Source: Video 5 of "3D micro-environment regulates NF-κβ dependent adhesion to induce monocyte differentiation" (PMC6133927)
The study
The authors ask how attachment to a surface, chemical inducers such as PMA, and the physical surroundings (liquid or gel) affect monocytes in culture. They mainly use the human monocytic line THP-1; RAW 264.7 cells, a mouse macrophage-like line, are used here because they are easier to transfect.

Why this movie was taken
It belongs to a set imaging the cell underside by reflection interference microscopy (RIM), with RAW cells at 0 h and 1 h after seeding without inducer, and at 1 h with PMA. This is the untreated control at 1 h, as printed in the frame. No fluorescent marker is described for RIM: in the greyscale image, membrane closer to the glass appears darker because of destructive interference. Single panel; the area outside the cells is uniform grey. 300 frames; 60x water objective with 1.5x extra magnification. Frame interval is not stated and there is no scale bar or running clock.

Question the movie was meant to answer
In untreated cells one hour after seeding, where does the membrane lie close to the glass, and how does this closeness vary over time?

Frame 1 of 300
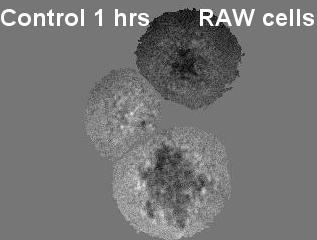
Three RAW macrophage-like cells, one hour after seeding without inducer, are holding themselves against glass through their undersides, and each has reached a different degree of contact. In macrophages generally, integrins bind adsorbed proteins and connect to actin, which pushes the membrane outward and down; the glycocalyx, membrane tension and thermal or motor-driven fluctuations hold it off or shake it. The gap is therefore a balance, typically tens to a hundred or so nanometres, and darkness here reports where it is small. None of these molecules is labelled, so adhesion itself is inferred.

One cell lies close to the glass over nearly its whole base, closest at the centre and, apparently, along the margin facing away from its neighbours. Its jagged rim meets a perfectly flat cell-free area that looks blanked out in processing, so the teeth cannot be read safely as filopodia or retraction fibres. The cell farthest from it is close only in an irregular central patch with a few satellites, while its broad periphery sits higher. The smaller cell between them shows just one or two tiny close spots, so it is probably the least attached. Brightness rises with height only to about 100 nm and then repeats [PMC10787898], so it cannot rank the higher regions.

The coming frames test whether these contacts are stable or continually form and release, giving the baseline against which PMA will be judged.

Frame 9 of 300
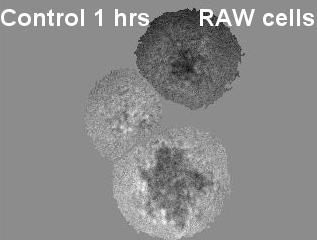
The undersides keep their overall pattern of closeness while its borders are remodelled, so the contact zones look persistent but not fixed. In the cell with the central patch, the core stays close to the glass. The flank satellite becomes joined to it as a broad lobe, although the junction flickers on the way, while the small satellite on the opposite, lower side weakens. Membrane is probably zipping down beside existing contact in one place and peeling away in another, through bond turnover or actin-driven and thermal undulation; RIM cannot separate these.

The smaller cell's one distinct close spot loses its compact form within the first few frames and becomes a weaker, diffuse close area at the same site, which suggests a loose touch rather than a secure anchor. The broadly apposed cell keeps its close centre, and a small raised spot beside that centre settles toward the glass. Its spreading cannot be judged, because its outline is cut out against a blank surround. The whole image, including the cell-free area, brightens in the latest frame, so the general paling of the cells does not mean that their membranes lifted.

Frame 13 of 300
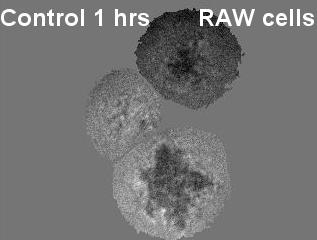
The cell with the central patch is holding its main contact while trimming the edge of it, so stability here seems to belong to the core rather than to the border. The flank lobe recorded earlier stays joined throughout and still tapers toward the cell margin, which makes it more than a passing undulation. At the end of the patch nearest the smaller cell, one shoulder pales over successive frames, leaving a narrower, pointed contact. Membrane there has probably lifted slightly, by local bond release or cortical pulling, though fluctuation without any adhesion could look the same.

The smaller cell's diffuse close area near its neighbours tightens again into a compact spot for about two frames, then blurs. It is the same site as the first touch, so one small region of membrane seems to be rising and settling without the contact maturing.

The broadly apposed cell keeps its close centre. Its apparent deepening accompanies darkening of the cell-free background, so it is not evidence of tighter contact.

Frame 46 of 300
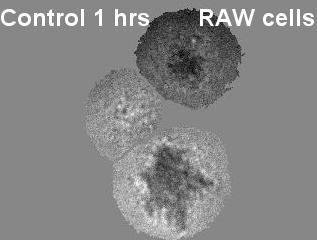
The patch-bearing cell keeps its main contact zone while reworking the edges, so its core now looks durable across a longer stretch. The flank lobe is the most active part: it pinches to a near-isolated knob on a thin neck, rejoins the core broadly, then narrows to a pointed spike. Its tip stays near the same place, so a small distal anchor probably holds while the membrane between tip and core lifts and settles; actin pulling or passive undulation could both do this. The end facing the smaller cell becomes blunter as close membrane partly returns at its shoulder, so the trimming noted earlier was reversible.

The smaller cell again brings membrane down near its neighbours, in two episodes of roughly six to nine frames, before losing it. These touches fall on the same spot as the earlier ones, so this is a favoured site, but still an unsecured one.

The broadly apposed cell holds its close centre, while a tiny spot beside it brightens where membrane had settled at the start, probably a renewed local lift.

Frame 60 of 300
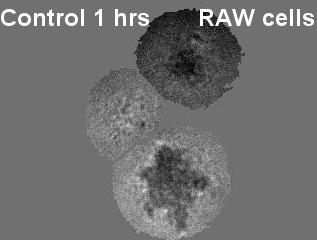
The patch-bearing cell is redistributing contact within its flank lobe while the core stays down. The pointed spike first thins, then gives way to a broader lobe and finally a blunt, strongly apposed knob nearer the core, with its tip slightly withdrawn. This weakens my earlier idea of a distal anchor: the tip itself has peeled up while membrane behind it settled. Inward actin pulling on the tip, with fresh bonding behind, would explain this, but so would relaxation of a stretched membrane fold; RIM cannot distinguish them.

The smaller cell, after showing only faint mottling, brings a compact spot close to the glass at its usual site near its neighbours in the last two frames, another touch whose persistence is untested.

The broadly apposed cell keeps its close centre. Its small lifted spot changes shape, with a close point now beside it, so the membrane there is still moving locally. The overall darkening is shared by the cell-free background and does not show tighter contact.

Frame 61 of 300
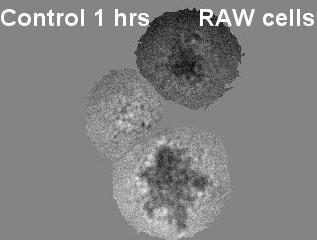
The cells keep the same contact map over this single-frame step, so the slower remodelling of the patch edges has not advanced measurably. The patch-bearing cell still holds its core and the blunt flank knob close to the glass, which shows only that this rearrangement outlasts one frame.

The smaller cell's touch near its neighbours is still present but already weaker and less compact, with a faint second point beside it. The membrane is probably fluctuating around that site rather than tightening onto it, although the difference is close to frame-to-frame flicker. The small lifted spot in the broadly apposed cell also changes shape only slightly, while its close centre stays put.

All three cells pale together with the cell-free background, so this is a brightness shift, not a general lifting of their undersides.

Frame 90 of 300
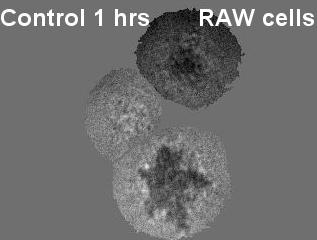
The patch-bearing cell rebuilds the pointed arm of its contact while the core stays down, so its flank seems to cycle between a few shapes rather than steadily gaining or losing hold. The blunt knob tapers outward early in the interval, then keeps a wedge-like form with a flickering tip. Close membrane has thus returned toward the site it had left. That earlier withdrawal was reversible, and this place may be favoured for contact, perhaps through residual bonds or a recurring membrane fold; RIM cannot tell which. Between the arm and the core's shoulder, membrane pales into a deeper notch, probably by lifting locally. A bright point also settles beside the opposite spur, suggesting raised membrane right next to a persistent contact.

The smaller cell loses its touch within a few frames, and the same site then reads paler than its surroundings for much of the interval, so membrane that had dipped there has probably risen instead. The broadly apposed cell's lifted spot becomes less distinct, while its close centre persists.

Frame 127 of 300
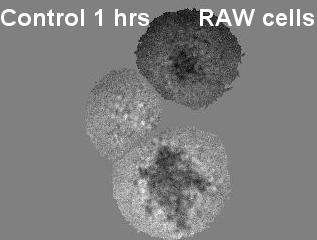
The patch-bearing cell again keeps its core down while contact at its edges is broken up and rejoined. The flank arm rounds from a point into a blunt, then knobbed end, is nearly pinched from the core by a paler neck, and finally reconnects as a slanting wedge. The notch beside it partly fills, so that local lift was reversible. On the opposite, lower side, a short leg of the patch thins at its base and leaves a small, ill-defined satellite. Membrane between two close points is probably bowing upward as bonds release or cortical actin pulls, though undulation would look similar. The persistent spur still borders raised membrane, so steep height differences can last beside contact.

The smaller cell makes no distinct touch at its favoured site. Membrane there stays paler than its surroundings for most of the interval and becomes one of several bright points at the end, so a spot that repeatedly touched down earlier is now probably held up. The broadly apposed cell keeps its close centre; the formerly lifted spot is no longer distinct. The final paling of the patch is partly shared by the background, so it does not establish core detachment.

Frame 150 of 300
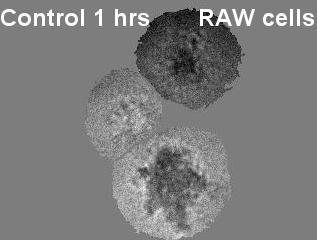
The patch-bearing cell is reshaping its flank contact again while the core stays down. The arm first sharpens into a long spike, then pales and pulls back over the last several frames into a blunt lobe broadly merged with the core, as the notch beside it fills. Close membrane thus returns to a form seen earlier, supporting reversible cycling rather than net spreading. Cortical pulling with bond turnover, or passive relaxation of a membrane fold, could drive it. The small lower satellite looks partly rejoined to its leg, and the opposite spur persists on a thin neck beside raised membrane.

The broadly apposed cell shows a clear local change: near its close centre, a small close point and paler surroundings emerge late and remain. Membrane there is probably buckling over a short distance, as it did earlier beside this centre, so even extensive apposition is not static.

The smaller cell loses most of its scattered bright points, but the one at its favoured site near its neighbours brightens sharply from about frame 144 and dims only in the latest frame. Membrane there has probably risen further, or a granule now overlies it; it still makes no lasting close contact.

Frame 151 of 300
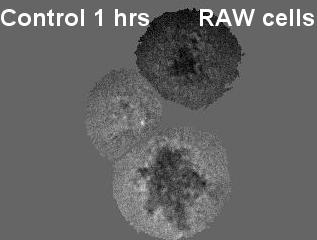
The smaller cell shows its bright point again, in its base on the side facing its neighbours, at the site that was bright for several frames before dimming briefly in the last one. It is also where this cell made its early close touches, so membrane there has probably shifted to a height giving stronger reflection, although an organelle or particle just above it could do the same. It is not a close contact, so this cell still shows no secure hold on the glass.

The other two undersides keep their contact maps. The patch-bearing cell holds its core, blunt flank lobe and opposite spur, and the broadly apposed cell keeps its close centre with the small neighbouring close point and paler surroundings, so that local buckling outlasts one more frame. All three cells darken together with the cell-free background, probably because display contrast is rescaled around the bright point, so this is no evidence of tighter attachment.

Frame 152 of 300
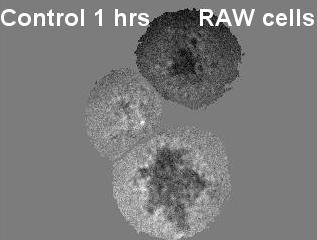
The three undersides keep their contact maps over this single-frame step, so the membrane remodelling seen over longer stretches is too slow to register here. The smaller cell's bright point stays at the same site, which agrees with its persistence before the brief dip. It still fits either membrane held locally at a more reflective height or an organelle or particle just above it, and the cell still shows no distinct close contact.

The broadly apposed cell keeps its close centre, and the small close points beside it, with paler membrane between, stand out a little more. This local buckling therefore persists, though its sharper look may be partly contrast. The patch-bearing cell holds its core and flank lobe, while the neck of its opposite spur looks slightly paler, within flicker.

All the cells pale with the background, so they have not lifted. The bright point's peak is weaker as the background recovers, which fits the idea that its peak had set the display scale in the previous frame.

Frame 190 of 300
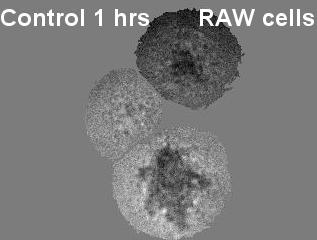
The patch-bearing cell keeps its core down while its edges go through another round of contact and release. The flank arm first gains a close knob, then extends into a long, pointed finger, with membrane raised inside its base from mid-interval, and ends narrower and blunter. At the end facing the smaller cell, the broad shoulder pales mainly late, leaving a pointed contact much like one seen earlier. Bond turnover under cortical pulling may reuse these sites, although passive undulation remains possible. The opposite spur survives.

The smaller cell loses its bright point within about six frames. At the same site a close spot then appears beside a bright point, fades, returns and vanishes, so the place that was probably raised comes down again without a mature contact. This reversal suits membrane moving vertically better than a fixed granule.

In the broadly apposed cell, the close point beside the centre disappears early and a lifted spot briefly takes its place, so that buckling was temporary. The centre itself looks more diffuse at the end, perhaps slightly loosened.

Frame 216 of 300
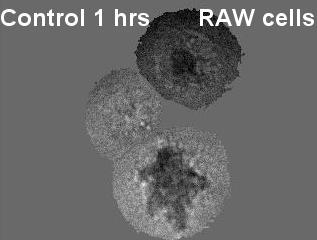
The patch-bearing cell consolidates the roots of its contact arms while its core stays down. The opposite spur, long held on a thin neck, gains close membrane at its base from about midway and ends as a broad wedge merged with the core. Membrane has probably zipped down between two existing contacts, through new bonds or a relaxing fold. The flank arm for a time encloses a lifted spot, which later fills in as the arm becomes a wedge again. Beyond the end facing the smaller cell, short bright streaks persist for much of the interval, suggesting raised or folded membrane bordering contact.

In the broadly apposed cell, the centre becomes compact early and stays so, with paler surroundings at the end. The loosening I suspected was therefore temporary. Small lifted areas come and go beside it.

The smaller cell again makes close spots near its neighbours, then loses them, leaving two bright points. The final darkening is shared with the background, so it does not show tighter contact.

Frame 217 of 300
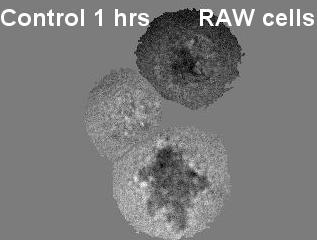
The broadly apposed cell has probably lifted small pieces of membrane right beside its close centre. A paler, sharp-edged spot now borders the centre on the flank away from the smaller cell, and a second, fainter one lies nearer the outer margin. Small lifts have come and gone here before, so this looks like the same local buckling at the edge of tight contact, perhaps where cortical actin pulls or bonds release. After one frame it could still be flicker, or detail that was smoothed out in the previous image. The centre itself stays close.

The smaller cell keeps one of its two bright points, while the other is nearly lost, so at least one was short-lived. The patch-bearing cell holds its core, flank wedge and broadened spur, with bright, probably raised membrane still beside the spur.

The background brightens with the cells, so their general paling does not mean detachment.

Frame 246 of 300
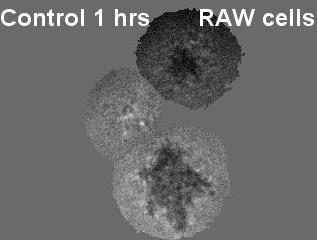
The patch-bearing cell remodels its flank contact again while the core stays down. The arm starts as a wedge, rounds briefly into a knob, then sharpens into a slanting finger with a broken, beaded tip. Its continuous part reaches no farther than before; the extra reach comes from a separate close point that appears beyond it from about frame 240. Membrane is probably settling at small points ahead of the continuous contact, through new bonds or a descending fold. The bright, probably raised membrane beyond the end facing the smaller cell fades by mid-interval, and that beside the opposite spur weakens, then returns late as a thin streak. The spur narrows to a point, so its consolidation was only partly kept. The lower leg pinches into a near-separate spot, then partly rejoins.

The smaller cell shows close and bright points alternating or side by side at its favoured site near its neighbours, with the bright point dominating toward the end. The alternation favours membrane moving vertically there over a fixed particle, still without secure contact.

The broadly apposed cell loses its lifted spot, briefly shows a thin lifted line beside its centre, then loses that too. The final darkening is shared with the background.

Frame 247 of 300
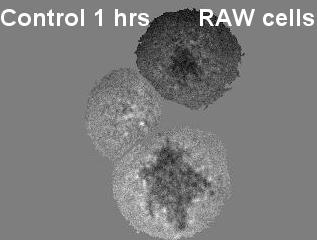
The three undersides keep their contact maps over this single-frame step, and only the tips of the patch-bearing cell's contact look different. Its flank finger now ends blunter, with one close point standing apart beyond the tip where the beaded end was. The membrane between them has probably risen slightly while that point stayed down, which fits contact at separate small sites. A thin close spike also extends from the end facing the smaller cell, and the lower leg looks like one continuous thin strand. The image is sharper than the last, so some of this may be recovered detail or flicker rather than new contact.

The smaller cell keeps its bright point near its neighbours and shows no distinct close spot. The broadly apposed cell holds its close centre, with no lifted spot returning beside it.

The cells pale together with the background, so they have not detached.

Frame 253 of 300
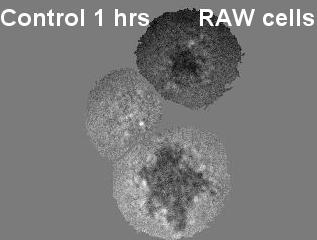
The patch-bearing cell is raising membrane around the border of its contact while the core stays down. The thin spike facing the smaller cell is lost within about three frames, leaving a blunt end. A pale, rounded area grows from about mid-interval in the angle between that end and the opposite spur. Local bond release or cortical pulling probably lets membrane bulge up between two surviving contacts, though passive undulation would also fit. The flank finger joins its distal close point, then partly separates again, so the gap between them fluctuates while the point remains.

The broadly apposed cell again develops lifted spots, one beside its close centre and another nearer the margin facing the smaller cell; both emerge midway and are present at the end. Its centre holds, so buckling recurs within otherwise extensive apposition.

The smaller cell keeps its bright point throughout, too steady for single-frame flicker. A held membrane height or an overlying particle could explain it, which tempers my earlier preference for moving membrane; no secure contact forms.

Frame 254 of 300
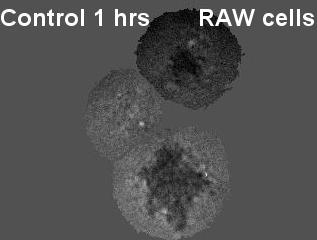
The patch-bearing cell gains a tiny, intensely bright crescent at the upper edge of its flank finger, where membrane was already pale one frame earlier. Membrane there has perhaps bulged sharply to a strongly reflecting height right beside close contact, but it is far smaller and brighter than the earlier lifts. A particle or granule just above the membrane, or a one-frame detector event, fits as well, so it cannot yet be called remodelling. The core, finger and opposite spur otherwise stay in place, with a faint distal close point still beyond the finger.

The broadly apposed cell keeps both lifted spots and its close centre, and the smaller cell keeps its bright point, so these local height differences outlast one more frame.

All cells darken with the background just as the crescent appears, as when the smaller cell's bright point peaked, which points to display contrast being rescaled around the brightest spot; it does not show tighter contact.

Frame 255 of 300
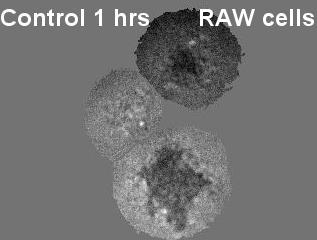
The three cells keep their contact maps over this single-frame step, and the intense crescent beside the patch-bearing cell's flank finger is gone after one frame. Nothing is left in its place: the finger still reaches the same site with close membrane at its tip. A sharp membrane bulge now looks unlikely, and a one-frame detector event, or less probably a passing particle, fits better. The cells and the cell-free background pale together as it vanishes, which strengthens the case that it rescaled the contrast; no underside has lifted.

The broadly apposed cell keeps its close centre and both lifted spots, the one beside the centre standing out more crisply, so this local buckling is outlasting frame-to-frame flicker. The smaller cell still holds its bright point, with at most a faint close speck beside it and no secure contact. The raised membrane between the patch-bearing cell's lower leg and opposite flank also persists.

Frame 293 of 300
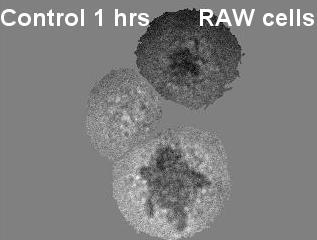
The patch-bearing cell keeps its core down while the narrow links to its outlying contacts loosen and re-form. The opposite spur thins until its tip is almost separate, rejoins, and ends as a blunt knob on a neck beside raised membrane. The lower leg similarly breaks into a satellite and returns as a strand. Because the tips survive, local anchors may persist while membrane between them rises and settles, although undulation could look alike. The flank finger alternates between blunt and pointed without net extension; a bright, probably raised spot flares beside its tip for about five frames around frame 282, and the bright lift beside the lower leg weakens.

The smaller cell holds its bright point for roughly a dozen frames more and then loses it; a diffuse close area briefly appears beside that site and vanishes, and the point flashes back only briefly. This again favours moving membrane, though a departing particle remains possible.

The broadly apposed cell's lifted spots fade; the one beside the centre returns, then gives way to a short close streak with paler surroundings. Its centre holds. The final paling is shared with the background.

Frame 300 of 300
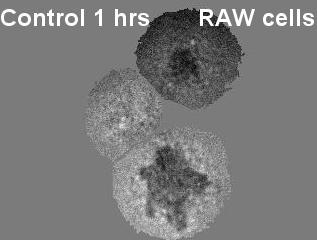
The patch-bearing cell ends the recording with its core still down and its edge contacts filled in again. The flank arm, pointed early in the interval, settles into a broader wedge, and the lower leg, nearly separate at first, becomes joined to the core. Raised membrane beside the opposite spur weakens while the spur keeps its site. Membrane has probably settled between surviving contacts, through new bonds or a relaxing fold.

The broadly apposed cell loses the close streak beside its compact centre within a few frames, and a lifted spot emerges there and stays, so this site reverses height once more. The smaller cell shows only shifting bright points and no lasting close contact. The slight final darkening is shared with the background.

Over the whole movie, untreated closeness differs greatly between cells: broad or central contacts persist while their borders fluctuate reversibly. The central patch ends only about 3–8% larger than it began, little beyond its own fluctuation, so its contact does not clearly spread; the cells' outer outlines are cut out and cannot report spreading. Three cells and unlabelled adhesion molecules limit how far this generalises.

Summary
Macrophages hold their undersides near glass by balancing adhesion and actin-driven pushing against glycocalyx repulsion, membrane tension and fluctuation. RIM reports only the resulting gap, and time is known only in frames.

One hour after seeding, three untreated RAW cells showed three states that lasted from frame 1 to 300. One was close over nearly its whole base, with a darker centre; small lifts or close points came and went beside that centre (frames 61, 152, 300). The second kept a central patch down while its arms were reshaped. Its flank satellite joined the core by frame 9, became a blunt knob by frame 60, later a finger with a separate distal point (frame 247), and ended as a broad wedge (frame 300). The patch's total area varied by only 2–4%, although just about half of the ground it ever covered stayed close almost throughout. The third, smaller cell repeatedly touched down at one site near its neighbours early on (frames 1, 12, 29, 40, 60); the same site later became a bright, probably raised point for long stretches.

Bond turnover with cortical pulling could drive the edge changes, but so could passive undulation: in other adherent cells, basal membrane fluctuations seen this way are mainly thermal with a weak active part [PMC10787898]. No patch clearly spread or detached. The cell outlines are a fixed cut-out against a blank surround, so whole-cell spreading cannot be judged.

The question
The movie answers this partly. Membrane lies closest under almost the entire base of one cell, under a central, lobed patch in another, and only at a tiny recurring spot, with a few fainter ones, in the third (frames 1, 61, 152, 247, 300). Closeness varies mainly at patch borders and in small areas beside contact, reversibly, while core regions persist. Most of these sites change little from one frame to the next and lose about half their correlation within roughly three to ten frames; the base of the patch's spur changes more slowly.

Absolute gaps and rates cannot be given, because height is uncalibrated, the frame interval is unknown and display contrast is rescaled from frame to frame. A brightness gradient may add to the dark outer margin of the closest cell. Three cells cannot define the untreated population, and the PMA comparison needs its own movie.

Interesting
1. Neighbouring cells differ greatly in contact under the same conditions. The companion 0 h control shows three cells in much the same arrangement, perhaps the same ones, with a smaller patch in the lower cell and a mostly pale upper cell; if so, the difference grew within the hour. They may be at different stages of attachment, or differ in integrin level or cell cycle. The difference is clear; its cause is unknown. Following many cells from seeding, then staining integrins and DNA, would test this.

2. The patch's arms and spur repeatedly return to the same sites (frames 61, 152, 247, 300); the flank arm's tip usually stays within about 5% of the cell's width. Small anchors or local surface features may favour contact there. I am fairly sure of the recurrence and unsure of anchors, since one tip withdrew by frame 60. RIM with labelled paxillin or integrin, with actin or myosin inhibition, would separate anchors and pulling from passive undulation.

3. The smaller cell has one site that reverses from close to bright and back (close at frames 1, 40, 60 and 184, bright at 119, 152 and 258), nearly always within one pixel of the same place. This could be probing membrane or an overlying granule. The reversal favours membrane, the long steady bright spells do not exclude a granule; confidence is low to moderate. Dual-wavelength RIM with membrane and lysosome dyes would distinguish them.

